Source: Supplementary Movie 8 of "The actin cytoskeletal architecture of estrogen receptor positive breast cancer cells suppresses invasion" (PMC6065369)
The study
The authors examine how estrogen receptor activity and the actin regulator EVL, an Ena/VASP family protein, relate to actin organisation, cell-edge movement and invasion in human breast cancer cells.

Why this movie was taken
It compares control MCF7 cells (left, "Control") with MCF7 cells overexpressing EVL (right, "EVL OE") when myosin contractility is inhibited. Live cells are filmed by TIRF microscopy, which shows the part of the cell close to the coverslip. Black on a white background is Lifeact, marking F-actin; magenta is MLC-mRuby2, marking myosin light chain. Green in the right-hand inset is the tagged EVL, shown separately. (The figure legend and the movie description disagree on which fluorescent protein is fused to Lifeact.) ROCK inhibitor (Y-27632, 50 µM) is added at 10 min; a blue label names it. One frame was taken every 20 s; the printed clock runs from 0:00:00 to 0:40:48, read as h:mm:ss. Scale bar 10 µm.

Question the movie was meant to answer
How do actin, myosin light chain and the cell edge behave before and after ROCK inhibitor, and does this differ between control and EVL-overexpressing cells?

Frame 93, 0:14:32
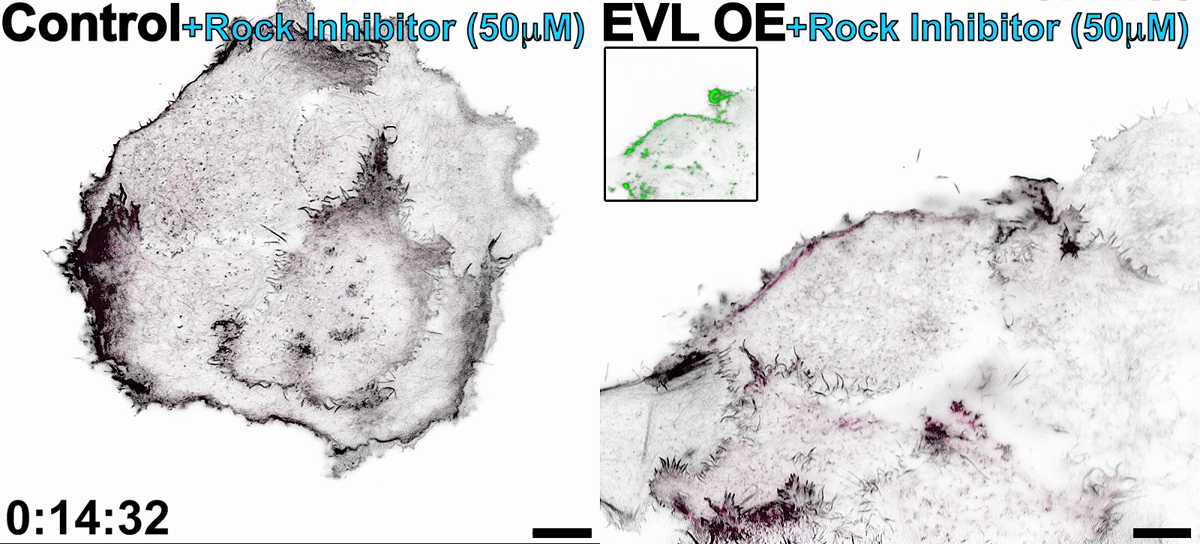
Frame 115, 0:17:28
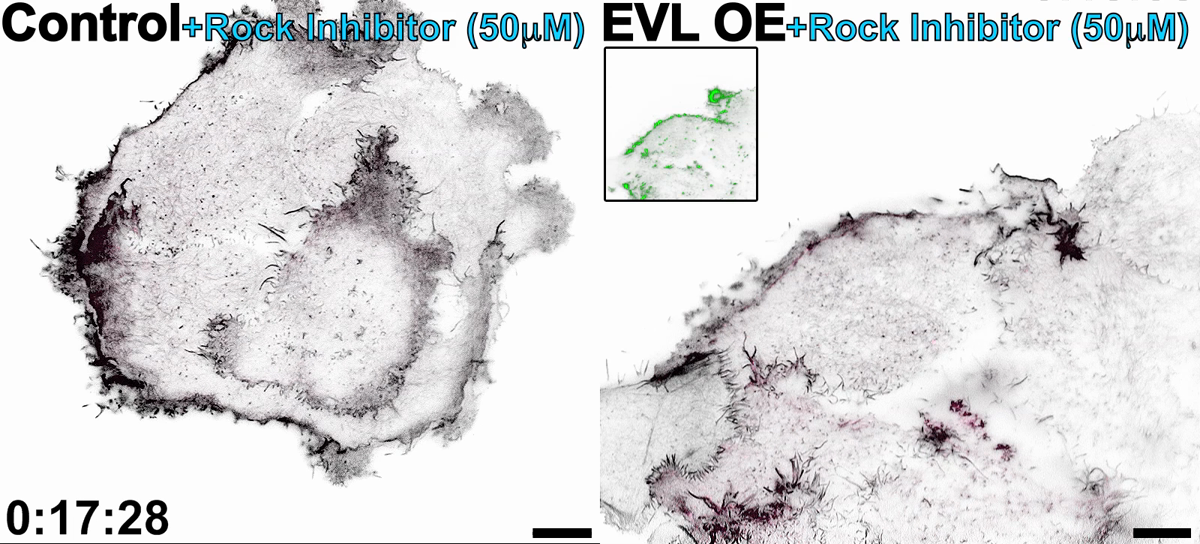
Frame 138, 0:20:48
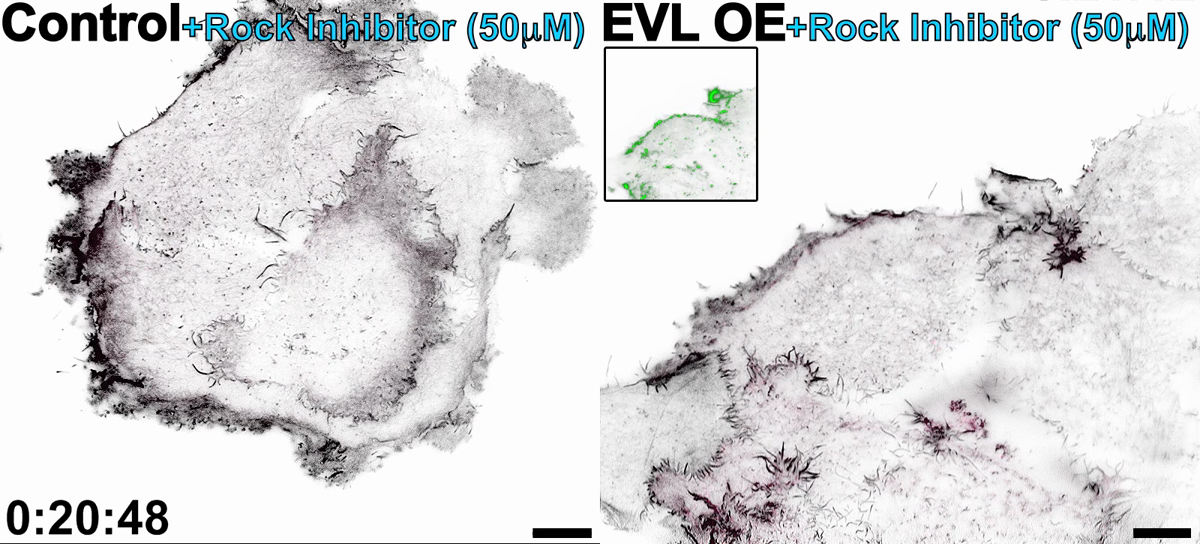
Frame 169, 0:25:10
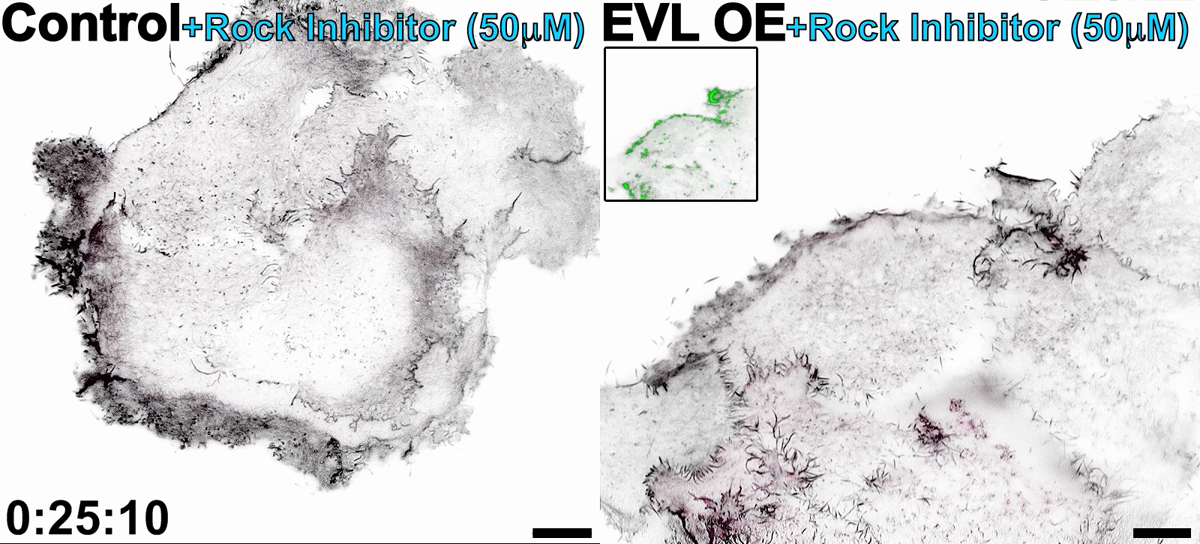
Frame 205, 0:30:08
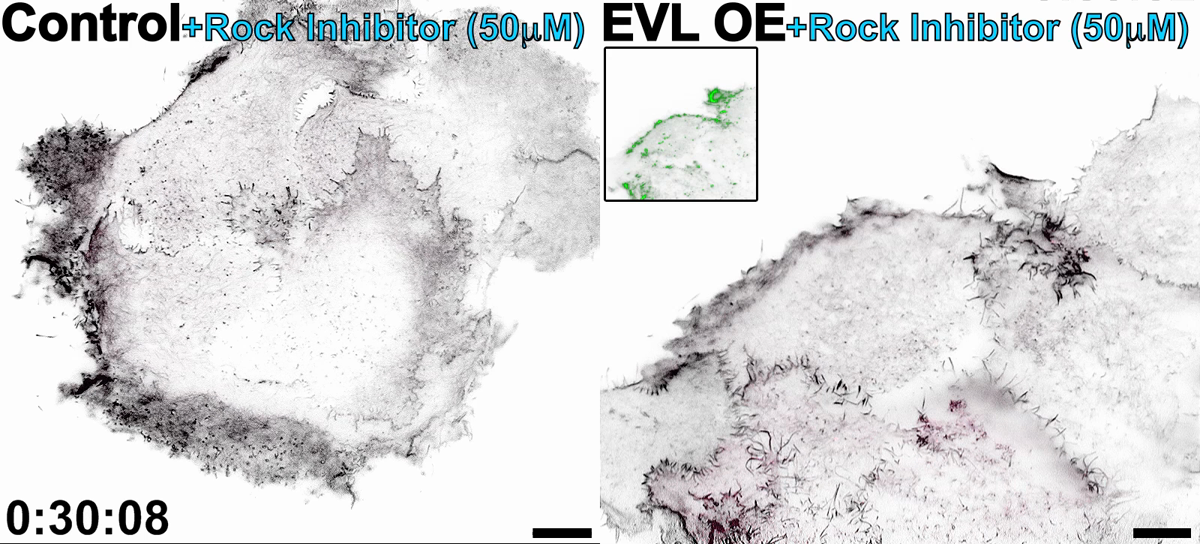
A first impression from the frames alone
A control margin also holds its line without visible myosin. This stretch carries light-chain bundles before the drug and loses them by about frame 81. It then stays straight and actin-lined to the end, while lobes spread from the margin on either side. The notes say only the EVL-overexpressing arch holds after myosin loss, but this is an internal counterexample. Inference: edge stability without marginal myosin may depend on local bundle or adhesion architecture that control cells can also build, perhaps with low endogenous EVL. EVL overexpression might make that architecture more widespread rather than create it.

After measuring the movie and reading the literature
One control edge stays still without visible myosin
In one of three control breast cancer cell fields, about 12 micrometres of myosin-rich edge stayed still for nearly half an hour after a drug removed its visible myosin, while a similarly myosin-rich edge of the same cell island advanced more than 10 micrometres.

What cannot be settled comes first: the film ends with the edge still in place, and nothing marks adhesions, crosslinkers, Rac or endogenous EVL in the control. The cause of the hold is therefore untested, and it was seen in one stretch of one island.

The observation itself is sound. ROCK inhibitor removes most visible light chain from this island within two to four minutes, and most of the myosin-rich margin then pushes out lobes. On the upper left, 11-13 µm of edge ends within 1 µm of its start, at every segmentation threshold tried, with drift near 0.2 µm. The part just above it gains a thin rim of 1-2 µm. By the same method most of the bottom edge advances 13-17 µm.

The useful point is the match. Quiet and bottom edges carried the same light chain before (36.7, 35.8) and after (1.6, 1.5) the drug. Neither starting nor remaining light chain explains the difference, and curvature does not either, since the bottom was the more concave.

Protrusion begins at separate places and spreads along the edge. In Movie 9 control, a light-chain-poor gap between two lobes stays still until late and is then overrun. Waiting for a neighbouring lobe is the simplest reading, at even odds. Against it, the left lobe creeps about 7 µm towards the quiet edge, then stops for the last 10-11 minutes. That leaves room for local resistance, which is the first reader's idea. The proposal that EVL makes such structures more widespread was not tested.

As a lasting hold of a myosin-rich edge it did not repeat: 0 of 2 other movies, with 0 of 66 µm in Movie 9 control, and Movie 5's quiet edge keeping much of its light chain. EVL cells remain quieter overall in both single-field comparisons, so the paper's contrast stands.

The paper prints this island in Fig. 5f, where the quiet edge can be seen, but its kymograph crosses the protruding lower margin and the text does not mention the exception. Supplementary Fig. 6a shows that MCF7 edge bundles can contain endogenous EVL, but not in this island. Separate protrusion centres under Y-27632 are already known (PMC7380942). What is left is a small, clear warning: one line per cell does not represent a margin.

Deciding test: film longer with vinculin and EVL labelled, and see whether lobes stop at adhesions or simply arrive later.

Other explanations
1. Local adhesion or bundle architecture holds the edge without myosin (first reader). 0.3, and may coexist with the main explanation. For: persistent actin line fixed to about 0.3 µm, short spikes along it, the neighbouring lobe stalls at its end. Against: pre-drug light chain does not separate it from edges that moved; actin was only slightly higher than at the bottom (50.5 v 39.3) and lower than at the left lobe (75.3). No adhesion or crosslinker marker: untested.
2. Endogenous EVL there. 0.05. For: Supplementary Fig. 6a shows tagged endogenous EVL along MCF7 edge bundles and strongest at their ends. Against/untested: no EVL channel in the control, and the bottom bundle would be expected to have it too (inference).
3. Edge geometry. 0.1. Against: curvature near zero on the hold (0.005), while the more concave bottom margin (-0.066) protruded.
4. Residual myosin. 0.02. Against: remaining light chain no higher than at moving edges (1.6 v 1.5 and 5.0). Signal below display range is not measurable.
5. Artefact (drift, focus, scaling, unseen protrusion above TIRF). 0.03.

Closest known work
Nearest opened: PMC7380942 (passages): Y-27632 gives several separate Rac1 centres and competing lamellipodia in MDA-MB-231 cells. Same: separate protrusion sites under ROCK inhibition. Differs: no myosin-rich epithelial margin followed, quiet gaps not measured in the passages read.
PMC6065369 (source; passages and figures opened): same cells and drug; the control edge described only as protruding.
PMC3396643 (passages): on recovery from blebbistatin, thin concave edge actin bundles form from filopodial roots, preceding myosin filaments. Same: edge bundle without assembled myosin. Differs: newly formed in fibroblasts, not a surviving margin.
PMC3914813 (title and abstract opening only): transient lamellipodia, protrusions travelling along the perimeter. PMC4714978 (abstract opening only): background.
LEFT AS NEW: in one island, a matched pair of myosin-rich edges that lose light chain equally but end 0 v more than 10 µm from their start, and a lobe that stalls at the quiet edge. The search was limited to 10 queries.

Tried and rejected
- Pre-drug light chain as predictor of holding: rejected. Over all 240 µm, Pearson r=0.02; on the 166 µm free of label and frame edge, Spearman rho between light chain and advance is +0.46, i.e. myosin-rich edges moved more. The two differ because the positions differ; neither supports myosin-rich edges holding.
- Curvature as the cause: the concave bottom protruded.
- Drift, focus or a missed dim lamellipodium: not supported.
- Movie 5 hold as a repeat: rejected, light chain retained.
- "Only the EVL arch holds": not true in Movie 8; EVL light-chain-rich margin advanced a median 2.4 µm and grew a thin rim. This does not overturn the paper: that margin still moved less than control, 2.4 v 12.8 µm at 50 µM and 1.6 v at least 17.4 µm at 75 µM (the measuring limit), one field each.
- First draft's lobe speed (0.75-1 µm/min) and 12 min stall: corrected to about 0.6 µm/min and 10-11 min.

